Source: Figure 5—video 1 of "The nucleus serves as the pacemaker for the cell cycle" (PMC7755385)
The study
The authors film cell-free cycling extracts of Xenopus laevis eggs, spread as thin layers (about 200 µm) in wells of a 96-well plate under mineral oil. They add different cell components and ask where in the extract mitosis begins.

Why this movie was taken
It tests DNA without added centrosomes. The extract was supplemented with λ-bacteriophage DNA (nominally 5 µg/ml); no sperm or purified centrosomes were added. Red is SiR-tubulin, a dye that brightens when bound to microtubules, so it is expected to be high in interphase and low in mitosis. Green is NLS-mCherry, a nuclear import probe that concentrates inside nuclei when their envelope is intact and disperses when it breaks down. Single panel showing one whole well, stitched from epifluorescence images (5x objective). The printed clock runs from 2 to 748 min, about 2 min per distinct frame. No scale bar is visible.

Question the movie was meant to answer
In extract given DNA but no centrosomes, do nuclei and microtubule structures form, how do the two signals change over time, and where in the well do changes start?

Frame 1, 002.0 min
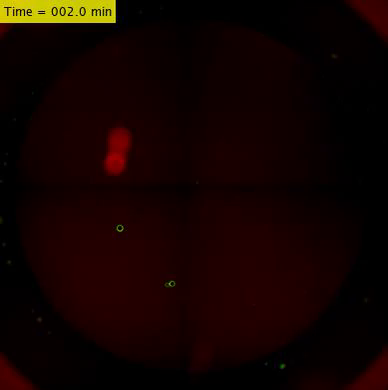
The well holds undiluted frog-egg cytoplasm without cells: tubulin, membrane vesicles, histones, nuclear import factors, mitochondria and the cyclin B–Cdk1 oscillator. In such extracts, cyclin synthesis drives Cdk1 up into mitosis, and APC/C-mediated cyclin destruction returns the cytoplasm to interphase. From other work, λ DNA is packaged into chromatin, wrapped in membrane and fitted with pores, producing nuclei that import NLS cargo without any sperm. These nuclei can concentrate mitotic regulators, whereas centrosomes, normally supplied by sperm, nucleate microtubule asters. Giving the extract DNA alone therefore asks whether nuclei, without added centrosomes, can form, organize microtubules around themselves and set where mitosis begins.

At 2 min the extract has not visibly built either structure. SiR-tubulin is faint and diffuse across the well, with no asters or fibrous array, so few microtubules have probably assembled; the extract may still be warming or the dye still binding, so I would not assign a cell-cycle phase from this low signal. NLS-mCherry marks no population of filled nuclei: the few hollow rings are more likely particles or droplets, since importing nuclei should fill with the probe. The bright paired SiR-tubulin patch is isolated and smooth, possibly a dye or tubulin aggregate, and does not establish a microtubule-organizing site.

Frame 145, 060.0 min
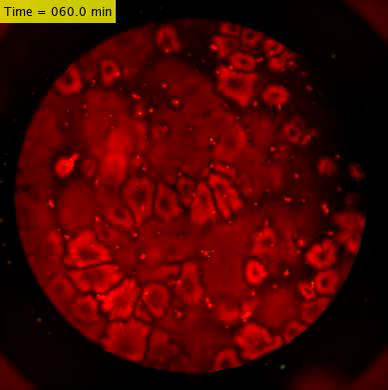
The extract has apparently passed through a mitosis-like state and returned to interphase, assembling microtubule arrays without added centrosomes. SiR-tubulin first rises diffusely by 12 min, as microtubules assemble or dye equilibrates, then breaks into mottling. By 30 min the microtubules form a strand network drawn in from the well edge, and by 40 min they are isolated foci in dark cytoplasm. That fits Cdk1 making microtubules short and unstable while motors, probably dynein, gather them; actomyosin contraction could contribute.

By 50 min some foci sprout halos in scattered patches while others stay compact, so interphase regrowth is not uniform. By 60 min microtubules fill most of the well and form cell-like territories, many with hollow centres and SiR-poor borders. In related extracts such borders form where neighbouring arrays meet. NLS-mCherry shows no filled nuclei, so I cannot assign the hollow centres to nuclei. The early rings vanish by 40 min, supporting their reading as particles or droplets.

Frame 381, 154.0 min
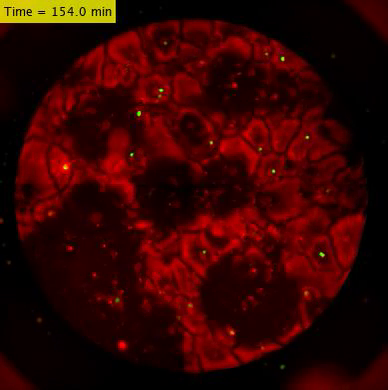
The cytoplasm keeps cycling without added centrosomes and has now built importing nuclei. Microtubules are lost across the centre by 76 min while rim arrays persist, reduced to foci that regrow by 92 min, and fill the well at 108 min. A second loss leaves compact foci at 122 min, regrowth follows by 138 min, and a third is under way at 154 min. That is 38-40 min per round, as expected if cyclin B-Cdk1 repeatedly rises and is switched off by APC/C.

NLS-mCherry marks only a few isolated specks at 66-74 and 106 min, then concentrates in about 30 puncta at 138 min, several at territory centres, so λ DNA has probably become enveloped chromatin with working pores. Several puncta have faded inside SiR-poor patches at 154 min while others stay bright in interphase territories, consistent with local envelope breakdown.

Mitosis starts in several patches in every round: holes at 74 and 112 min merge within minutes, whereas the third round spreads more slowly and opens first in the lower left, at about 146 min. The lower-left, upper-left and central sites were already among the earliest to clear in the two previous rounds, before puncta were detectable there. Importing nuclei may reinforce these sites, but either chromatin not yet importing visibly or something else in the cytoplasm marked them first.

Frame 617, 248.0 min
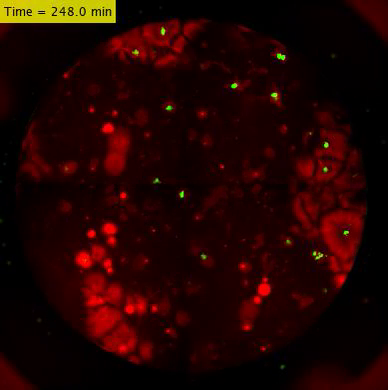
The extract finishes the third mitosis and passes through two more rounds, and mitosis now has a repeatable spatial order. The lower-left cytoplasm leads each time, opening at about 184-186 and 226-228 min; further patches then open at the upper left, near the centre and at the lower right, and the right rim and top come last. At 248 min the lower left is already regrowing arrays from foci while the centre stays mitotic and the top and right rim still hold microtubules.

The lower left repeats every 39-42 min, whereas the well as a whole takes 42-46 min, so its lead over the typical cytoplasm grows from about 9 to 16 min across these rounds. A faster local rhythm is what a pacemaker should show and is hard to explain by a fixed phase gradient; it probably spreads Cdk1 activation outward.

NLS-mCherry puncta become brighter and some clumped, so nuclei are probably importing more and aggregating. Several remain bright in SiR-poor cytoplasm at 248 min, so envelope breakdown lags microtubule loss or is incomplete there. The leading region has no obvious excess of nuclei, so nuclear control of origins remains unproven.

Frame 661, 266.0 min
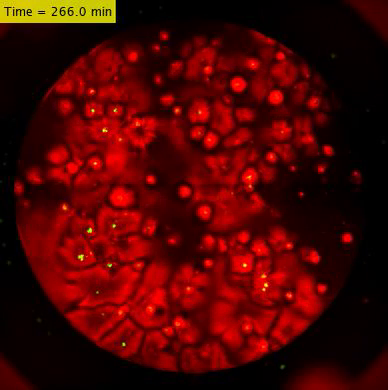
The cytoplasm leaves mitosis in roughly the order it entered, with the right rim completing the sequence. As lower-left arrays are already regrowing, the last interphase territories at the top and right rim lose their microtubules, and their NLS-mCherry puncta fade by 258 min. The central puncta that outlasted microtubule loss are gone by 252 min, so envelope breakdown there was delayed by minutes rather than incomplete.

Compact foci then expand into arrays that meet at SiR-poor borders, probably as APC/C-driven cyclin destruction lowers Cdk1 activity and lets microtubules lengthen. Regrowth also starts in separate lower-right and upper-left patches, so the lower left is not the sole leader. By 266 min most of the well is refilled, while the right rim holds only small foci.

NLS-mCherry returns first in early-regrowing territories, as expected for rebuilt envelopes resuming import. Many expanding foci show no punctum, so microtubules can apparently organize without a detectable importing nucleus.

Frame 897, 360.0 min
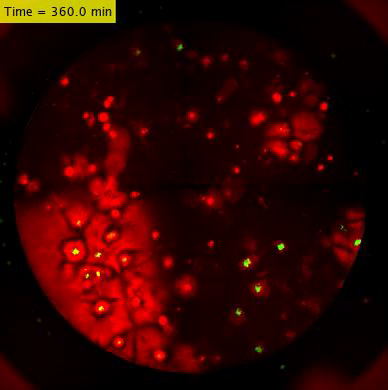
Mitosis now behaves like an expanding wave from a recurring source. Microtubules start to vanish from the lower left at 273-276 min, then across most of the well by 298 min, leaving interphase cytoplasm at the top and lower right. In the next round, a SiR-poor patch opens there at about 322 min, is rounded at 328 min and widens by 344 min while foci already regrow inside it; by 360 min that interior is interphase again. Mitotic entry followed by exit from the same site fits a trigger wave, probably carried by Cdk1's positive feedback and diffusion. Separate upper-right and upper-left patches at 344 min show secondary origins.

The lower left repeats every 47-49 min and the well as a whole every 50-54 min, so the cycle is lengthening while the lower left stays ahead, its lead over the typical cytoplasm now about 24 min.

The 328 min patch opens over a cluster of NLS-mCherry-filled nuclei; shortly before it opens, the region holds about seven nuclei where two would be expected from its area. That weakens my earlier view that the leading region had no nuclear excess, though lagging regions had not yet rebuilt their nuclei for comparison. Lower-right nuclei stay bright after microtubule loss at 360 min, so envelope breakdown again trails.

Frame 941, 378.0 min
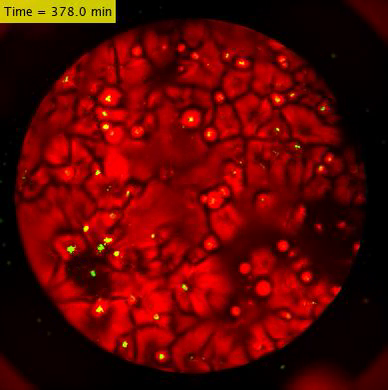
The next mitosis begins in the lower left before the previous one has fully cleared the right rim. A small SiR-tubulin-poor hole opens there between 374 and 378 min, about 54 min after the site last opened, so the rhythm is lengthening. It forms around NLS-mCherry-filled nuclei, two of which had drawn together by 372 min. One nucleus inside the hole is already smaller and dimmer, probably starting envelope breakdown. This is the clearest association yet between an origin and imported nuclei, which may concentrate Cdk1 activators. But these nuclei also had the longest interphase to import, so cause remains unproven.

Elsewhere, mitotic exit advances from the lower-left front and from upper foci that expand and meet by 372 min. Lower-right nuclei lose their probe by 364 min and the rim nucleus by 370 min, confirming delayed breakdown. Many arrays lacking puncta at 360 min gain central ones by 372-378 min, so some apparently nucleus-free foci probably held chromatin not yet importing detectably.

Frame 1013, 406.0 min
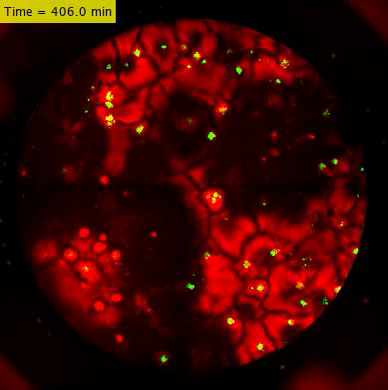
Mitosis spreads outward from the lower-left origin while other origins fire ahead of it. SiR-tubulin loss grows from a small hole to much of the well's left side by 402 min. The rightward front advances steadily at about 65 µm/min between 380 and 399 min if the well is roughly 6.5 mm wide, close to the roughly 60 µm/min of Cdk1 trigger waves in similar extracts (PMC11237086). A separate patch opens around two NLS-mCherry-filled nuclei by about 390 min, before the front reaches them, another in the upper right by 396 min, and a third around the upper-central nucleus by 402 min. These nucleus-centred openings strengthen the case for nuclear origins, but bright nuclei at the upper left remain in interphase, so import alone is not sufficient.

Lower-left nuclei lose their probe minutes after surrounding microtubules, as before. Microtubule foci then appear near the lost nuclei by 392 min and sprout halos by 406 min, probably marking Cdk1 inactivation behind the front. A faint punctum in the largest focus suggests import is resuming.

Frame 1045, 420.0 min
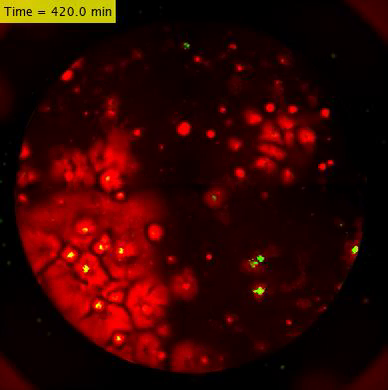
The last interphase cytoplasm enters mitosis while the earliest-firing regions leave it, so exit follows the order of entry. The upper arc and lower-right territories erode from their edges, and a new hole opens inside the lower-right block by 412 min. Nearly all these arrays are gone by 418 min. The upper-left nuclei that had held out lose their microtubules by 414 min and most of their NLS-mCherry by 418–420 min, so they were delayed rather than exempt. Two lower-right nuclei stay bright at 420 min, again showing envelope breakdown trailing.

Lower-left arrays expand and meet at SiR-tubulin-poor borders, and several gain central NLS-mCherry, confirming resumed import. The upper-right patch forms a second exit centre, its foci growing into a cluster.

One nucleus beside the old lower-left front loses its probe between 406 and 412 min; a microtubule focus then appears at that spot and sprouts a halo by 420 min. Its chromatin probably organizes the new array, perhaps through RanGTP-driven nucleation and motors, without added centrosomes.

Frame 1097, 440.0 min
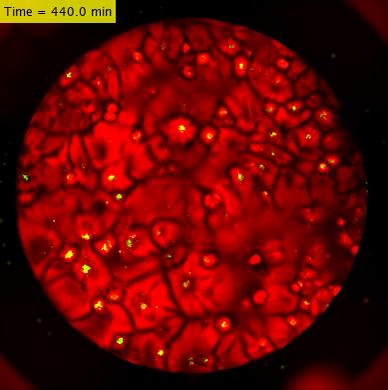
The cytoplasm completes mitotic exit and is almost entirely in interphase by 440 min. Microtubule arrays expand from the lower left and the upper-right cluster, joined by upper-left and lower-right rim foci. They meet across the centre by about 434 min, then fill the lower right last. Falling Cdk1 activity probably permits this regrowth.

The lagging lower-right nuclei lose their NLS-mCherry by 426 min and the rim nucleus by 430 min. Compact microtubule foci appear at or near the lower-right nuclear sites by 430 min, but still lack a clear punctum at 440 min. This repeats the breakdown-then-focus sequence and supports chromatin organizing the arrays. Upper-right and central arrays, which exited earlier, have regained central NLS-mCherry, so import follows microtubule regrowth.

The lower-left origin has not reopened by 440 min, 64 min after its last opening, despite bright nuclei; its previous interval was 54 min. The rest of the well has been lengthening too, from about 38 min between the first mitoses to 56 min between the last two, so the oscillator is slowing gradually, perhaps from energy depletion or accumulating nuclear inhibition of Cdk1.

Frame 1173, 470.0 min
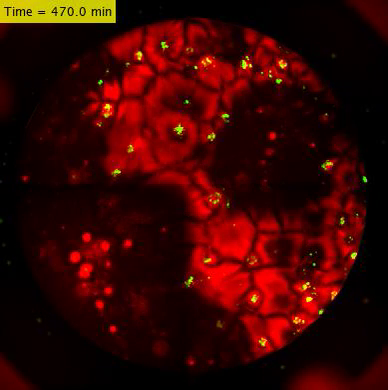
The oscillator has slowed but not stopped: the lower-left origin fires again about 70 min after its last opening, a sharp step up from 54, while the well as a whole lengthens more gently to about 66 min. Microtubules vanish there between 444 and 450 min around the brightest nuclei, and the largest loses its NLS-mCherry by 450 min while its neighbours keep theirs. Mitosis then spreads through much of the left side at roughly 70 µm/min on the same assumed well width, again fitting a Cdk1 trigger wave. The upper-right origin opens independently by 456 min, about 60 min after its last firing, and another clearing starts at the lower rim, so sites have different periods and the lower left's lead over the upper right has shrunk.

A compact microtubule focus appears at the largest nucleus's former site by 456 min, then at its neighbour's by 460 min. About ten lower-left foci brighten by 470 min, before the lower right has entered mitosis. This close match in place and order strengthens the case for chromatin organizing them. Imported NLS-mCherry is brighter in the remaining interphase nuclei, consistent with a longer import period.

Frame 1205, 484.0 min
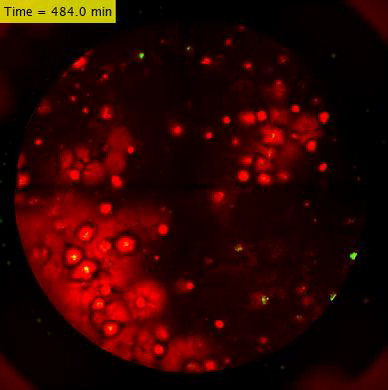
The cytoplasm finishes this mitosis as fronts from the lower-left and upper-right origins consume the interphase band between them. They break its central neck by 476 min, leaving shrinking top and lower-right remnants that are almost gone by 482 min. The fronts leave no sign of passing into each other's territory, as expected for trigger waves meeting cytoplasm already in mitosis. The upper left clears completely as well, leaving only the inert paired SiR-tubulin patch, which does not cycle with the cytoplasm around it.

Exit again follows entry: lower-left arrays expand and fuse, while upper-right foci multiply and begin to sprout. Lower-left arrays regain central NLS-mCherry by 476 min, and a faint punctum appears in the upper right by 484 min, so import is resuming.

Between these regions, several nuclei lose their probe and compact microtubule foci appear at or near their sites within minutes, again supporting organization by chromatin. A few lower-right and rim nuclei remain filled at 484 min, their envelopes again lagging microtubule loss.

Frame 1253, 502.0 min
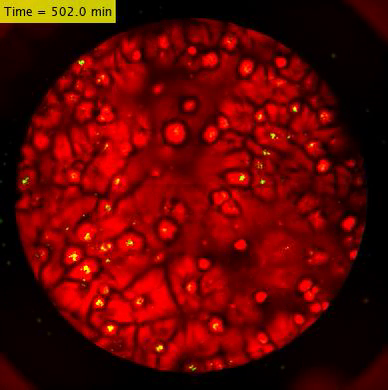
The cytoplasm completes mitotic exit and is almost entirely in interphase by 502 min, again following the order of entry. Lower-left and upper-right arrays extend toward each other and meet across the centre by about 496–500 min; the lower right fills last, probably because Cdk1 was switched off there latest.

The lagging lower-right and rim nuclei lose their NLS-mCherry by 490 min, and compact microtubule foci stand at the sites of two of them by 490–492 min, repeating the breakdown-then-focus sequence. These late foci brighten but stay compact inside SiR-poor rims, while a broad, diffuse array with only tiny specks grows between them from 492 min. Microtubules therefore also assemble without a compact focus, so expansion of chromatin-associated foci does not explain all regrowth; spontaneous or membrane-associated assembly may contribute.

NLS-mCherry strengthens in the lower left, then the upper right and left rim, but remains scarce in the lower right, consistent with import resuming in exit order.

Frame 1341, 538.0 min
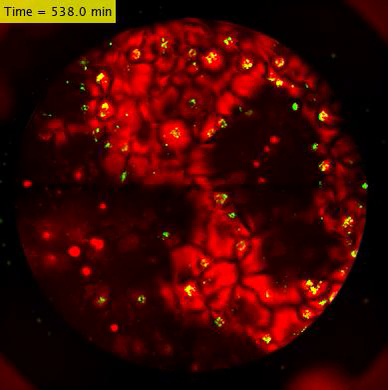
The cytoplasm completes interphase, then re-enters mitosis from several origins. The compact foci left in the lower right have gained central NLS-mCherry by 538 min, confirming that they held chromatin. The left-side origin opens by 514 min, about 65 min after its last firing, so the slower rhythm persists. Its SiR-tubulin-poor hole starts beside the brightest nuclear cluster, around only tiny, faint puncta. This weakens my link between origin and strongest import; the brighter nuclei even keep local arrays until 520-526 min. The upper-right origin clears around its nuclear chain by 526 min, and a lower-right hole opens by 532 min in cytoplasm that previously lagged, merging with it by 538 min.

Nuclei hold their probe for minutes after losing microtubules, then compact foci replace them: at the left cluster by 526-532 min, and in a row matching the upper-right chain by 538 min. Chromatin probably gathers these microtubules through RanGTP and motors.

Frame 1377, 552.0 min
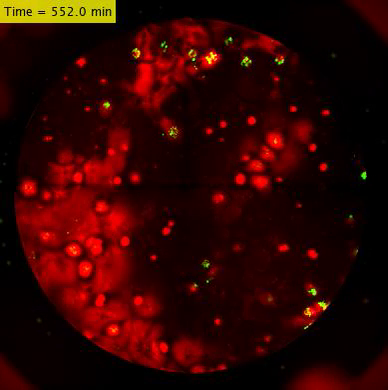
The cytoplasm drives nearly all its remaining interphase territories into mitosis while the left side leaves it. Fronts sever the central neck by 542 min, strip the right rim and erase the lower-central block between 548 and 552 min, leaving mainly a shrinking upper remnant and a lower-right rim fragment. The upper-central and several top nuclei keep NLS-mCherry after losing much of their surrounding array, so envelope breakdown trails again.

Three nuclei between the left side and centre lose their probe by about 542 min, and one compact microtubule focus appears at or near each site by 546 min, probably gathered by mitotic chromatin. This is the clearest one-to-one match so far.

Exit starts on the left by 540 min, where microtubules regrow mainly as a diffuse field between foci that stay compact inside SiR-tubulin-poor rims. In earlier rounds diffuse regrowth along the left rim accompanied foci that sprouted and expanded; now it does most of the refilling. Falling Cdk1 probably permits it, though the source of nucleation is unclear. Upper-right foci multiply, and diffuse microtubules appear beside them by 552 min.

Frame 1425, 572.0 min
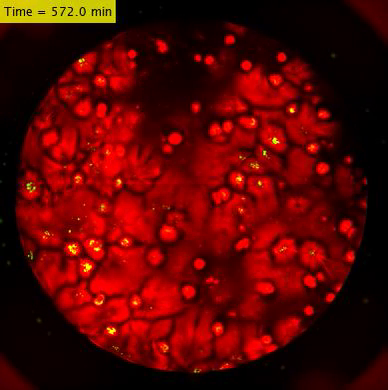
The cytoplasm completes mitotic entry at the top while the rest of the well returns to interphase. The last upper microtubules disappear between 556 and 562 min, but two upper nuclei keep NLS-mCherry until about 562-564 min, so envelope breakdown trails again. Microtubules regrow outward from the left and upper-right regions, meet across the centre by about 564-568 min and also refill the lower right. The upper cytoplasm, the last to enter, is still mitotic at 572 min. The top has lagged alongside the right side in most rounds and is now the last to enter, while the lower right has gained an origin of its own, so the slowest site is not fixed by a standing phase gradient.

The upper-central nucleus gives the clearest sequence: its probe fades by 558 min as faint tubulin gathers there, and a compact focus forms by 562 min. The row of top nuclei is likewise replaced by a matching row of foci, supporting chromatin as organizer.

NLS-mCherry returns inside many left and upper-right foci that remain compact, so import does not require expansion. Two lower-right foci do sprout radial microtubules around NLS-mCherry, so both modes coexist.

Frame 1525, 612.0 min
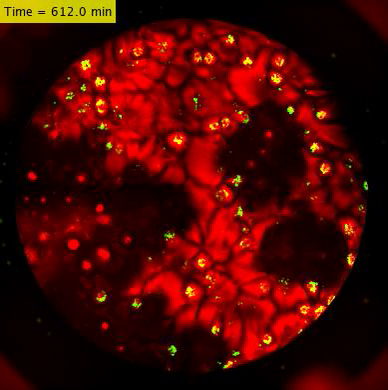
The cytoplasm completes interphase, then re-enters mitosis from three centres. The mitotic top refills with microtubules by about 584 min, and its compact foci, like the central one, gain NLS-mCherry by 598–612 min, confirming that they hold chromatin.

The left origin reopens by 584 min, about 70 min after its last firing. It starts between the rim and the bright nuclear cluster, around only faint puncta, while the cluster keeps local arrays until 590–598 min. Strong import therefore does not by itself pick the first site. The front reaches the centre by about 604 min, but two right-side holes open ahead of it around filled nuclei by then, roughly 72–78 min after their last openings.

In the left cluster, three nuclei lose their probe one after another between 598 and 612 min, and a compact focus replaces each, again supporting organization by chromatin. Diffuse microtubules return near the left rim by 612 min, so mitotic exit is probably beginning where entry began. The new lower-right clearing has lost its nuclei but shows no compact foci yet.

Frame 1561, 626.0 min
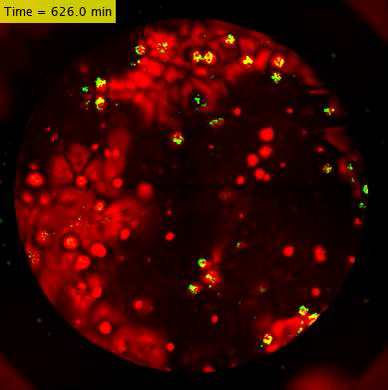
The cytoplasm drives mitosis through the band between its origins while the left side exits. Left and right fronts cut the central neck between 616 and 620 min, then strip the lower-central block to small arrays around three nuclei by 626 min. Interphase persists mainly at the top, the laggard for a second round, and at the lower-right rim. The central nucleus keeps NLS-mCherry at 620–622 min after losing its array, then loses it by 626 min, so envelope breakdown trails again.

A nucleus left of centre fades by 616 min and a compact focus marks its site by 620 min; two lower-left nuclei follow similarly. Foci also enlarge along the upper-right nuclear chain and appear by 620 min in the lower-right clearing, so its missing foci were only delayed. Chromatin probably gathers them.

On the left, diffuse microtubules spread between compact foci, with a separate patch growing at the lower rim. Falling Cdk1 activity probably permits this, and faint NLS-mCherry in several left foci suggests import is resuming.

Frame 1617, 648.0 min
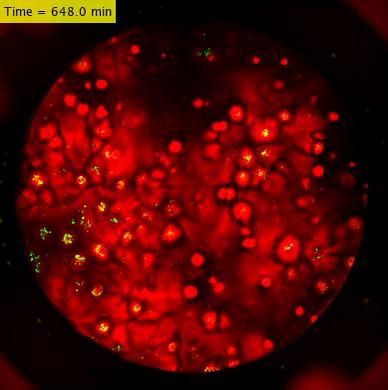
The left side begins losing microtubules again while the top is still completing the previous mitosis. SiR-tubulin starts to dim at the left rim at about 644-648 min, some 64 min after that site last opened, which would suit another round. But the lower-left cytoplasm has held its arrays for only about 30 min since regrowing, against 46-51 min in the three rounds before, and the signal dims diffusely around several NLS-mCherry-filled nuclei and granules rather than from a sharp hole. An early mitosis is possible, but the timing is unusual.

Before this, microtubules regrow from the left, from the upper-right chain and around lower-right foci, meeting across the centre by about 644 min as Cdk1 activity probably falls. The top, last to enter this mitosis, is nearly stripped of arrays by 640 min; its paired nuclei keep NLS-mCherry until 644 min and are almost faded at 648 min.

Three nuclei above the centre lose their probe between 626 and 634 min, and a compact focus replaces each; two appear by 634 min, the third only by 644 min. Upper-right foci regain NLS-mCherry by 640 min, confirming that they hold chromatin.

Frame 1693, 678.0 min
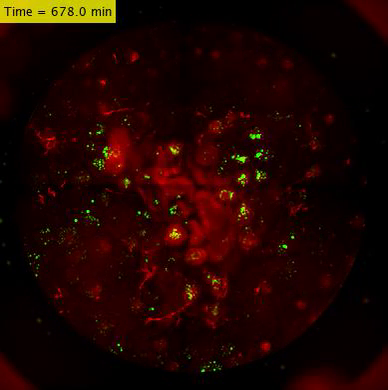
The cytoplasm loses nearly all its microtubules, but this does not look like the earlier mitoses. After the left rim, SiR-tubulin falls around much of the rim by 658-664 min, and the loss closes in on the centre, leaving only faint remnants at 678 min. The top, which had barely finished mitosis, also loses its compact foci without completing an interphase.

Nuclear responses differ too. Left-side nuclei still hold granular NLS-mCherry about 30 min after their arrays began to disappear, whereas envelopes previously broke down within minutes. Central foci gain clear puncta even as their microtubules fade, and the upper-right chain stays bright. No compact foci replace the nuclei; instead, thin strands, probably residual bundles, appear along cleared areas. Left-side regrowth, due about 26-28 min after opening, is absent.

The extract may be failing, through energy depletion or apoptosis, although an abnormal, incomplete mitosis remains possible. The loss covers the roughly 3 mm from rim to centre in about 35 min, faster than the nearly 28 µm/min of apoptotic waves in similar extracts (PMC11237086), so one apoptotic front crossing the well fits poorly; failure from many points along the rim fits better.

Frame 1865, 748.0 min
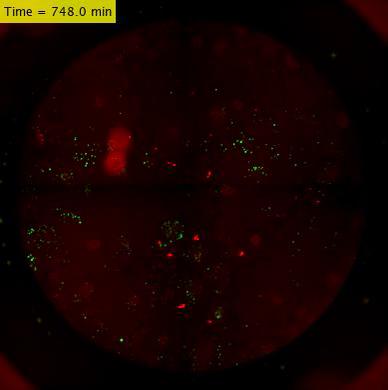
The extract has stopped cycling and is most likely dying. The last central microtubules thin into strands by 690 min, draw up into short branched clumps by 700 min, then shrink to a few compact remnants that barely change after 724 min. Residual motor or actomyosin contraction may gather these bundles while the rest depolymerizes. No arrays regrow by 748 min, 100 min after the left-rim clearing and well beyond the previous 64-77 min period.

The upper-right nuclei lose their filled NLS-mCherry signal by 700 min, leaving scattered granules that neither disperse fully nor refill. This suggests nuclear fragmentation or aggregated protein rather than orderly envelope breakdown. The tubulin clumps mostly lie beside the granules rather than replacing nuclei, so sustained mitotic arrest fits poorly. Energy depletion or apoptosis fits better, but neither marker distinguishes them. The study's extract without sperm, centrosomes or nuclei ends the same way, its microtubules closing inward and thinning to strands and then clumps, so this death does not require nuclei. The smooth paired SiR-tubulin patch persists unchanged in character, supporting its reading as an inert aggregate.

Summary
The cytoplasm alternates between interphase and mitosis through eleven rounds, probably because cyclin synthesis activates Cdk1 and APC/C then destroys cyclin. SiR-tubulin reports microtubules assembling and disassembling; NLS-mCherry reports nuclear import and envelope breakdown. Microtubules gather into foci by 40 min and fill the well by 60 min, before importing nuclei are detectable. Nuclei first fill clearly at 138 min, so λ DNA has probably become enveloped chromatin. The first two mitoses cross the well in 12-16 min from several sites. From about 146 min the lower left leads; it cycles faster than the rest, its lead grows from about 9 to 26 min by 402 min, and from 322 min its clearing expands and later exits from the same region at roughly 65-70 µm/min, fitting a Cdk1 trigger wave, while other origins fire independently. The period lengthens gradually, from about 38 to over 70 min, and the last mitoses take 40-55 min to cover the well, ending at the top. Nuclei lose their probe a few minutes after surrounding microtubules, and compact foci often replace them. After about 648 min microtubules collapse, nuclei become granular and cycling stops; by 748 min the extract is probably dead.

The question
The movie answers partly. Nuclei and microtubule arrays clearly form without added centrosomes (138, 360, 470 and 572 min), and both signals cycle, microtubules usually falling before NLS-mCherry, by about 2-5 min in most rounds. Mitosis starts at several interior or near-rim sites, most persistently in the lower left. From 273 min most origins lie within about 0.1 mm of an NLS-mCherry punctum, closer than a typical point in the well, and openings around filled nuclei at 374-402 and 444-456 min favour nuclear origins. Other work found that brighter nuclei act as pacemakers and that purified DNA suffices without centrosomes (PMC7314552). However, the lower-left, upper-left and central sites were already early at 74 and 110 min, before puncta were detectable there; openings at 514 and 584 min began among faint puncta beside the brightest cluster; and some bright nuclei fired late. So strong import alone does not choose the site. The study's extract without sperm, centrosomes or nuclei also forms microtubule territories and sweeping mitotic waves without nuclear puncta, so DNA is not required for either, though that may be a different extract. With no Cdk1 or DNA reporter, nuclear causation is unproven.

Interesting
1. Compact microtubule foci often replace nuclei (one-to-one for three nuclei at 542-546 min, and at 558-562 min) and later regain NLS-mCherry. In several rounds about half to three-quarters of lost nuclei have a focus close by, against about a fifth expected by chance. Mitotic chromatin probably gathers microtubules through RanGTP and motors. I am fairly confident of the association, less so of the mechanism. Label DNA, then inhibit Ran or dynein.

2. Interphase regrowth changes in balance. Diffuse microtubules fill part of the left rim from the early rounds, but then alongside foci that sprout and expand; from about 492 min most foci stay compact and the diffuse field does most of the refilling (clear at 572 min). Chromatin may retain microtubules more strongly as the extract ages, or nucleation may become dispersed. I am confident of the gradual change, unsure of its cause. Track EB1 comets and γ-tubulin, and vary DNA dose and extract age.

3. The final collapse closes inward from much of the rim within about 35 min, while nuclei stay granular for about 30 min instead of breaking down promptly. The extract without nuclei collapses inward in the same way, so neither nuclei nor DNA is needed. It could be energy depletion, apoptosis starting at many rim points, or abnormal mitosis; I moderately favour the first two, since one apoptotic front at about 28 µm/min (PMC11237086) would be too slow. Add caspase and Cdk1 reporters, a caspase inhibitor, or fresh energy mix.

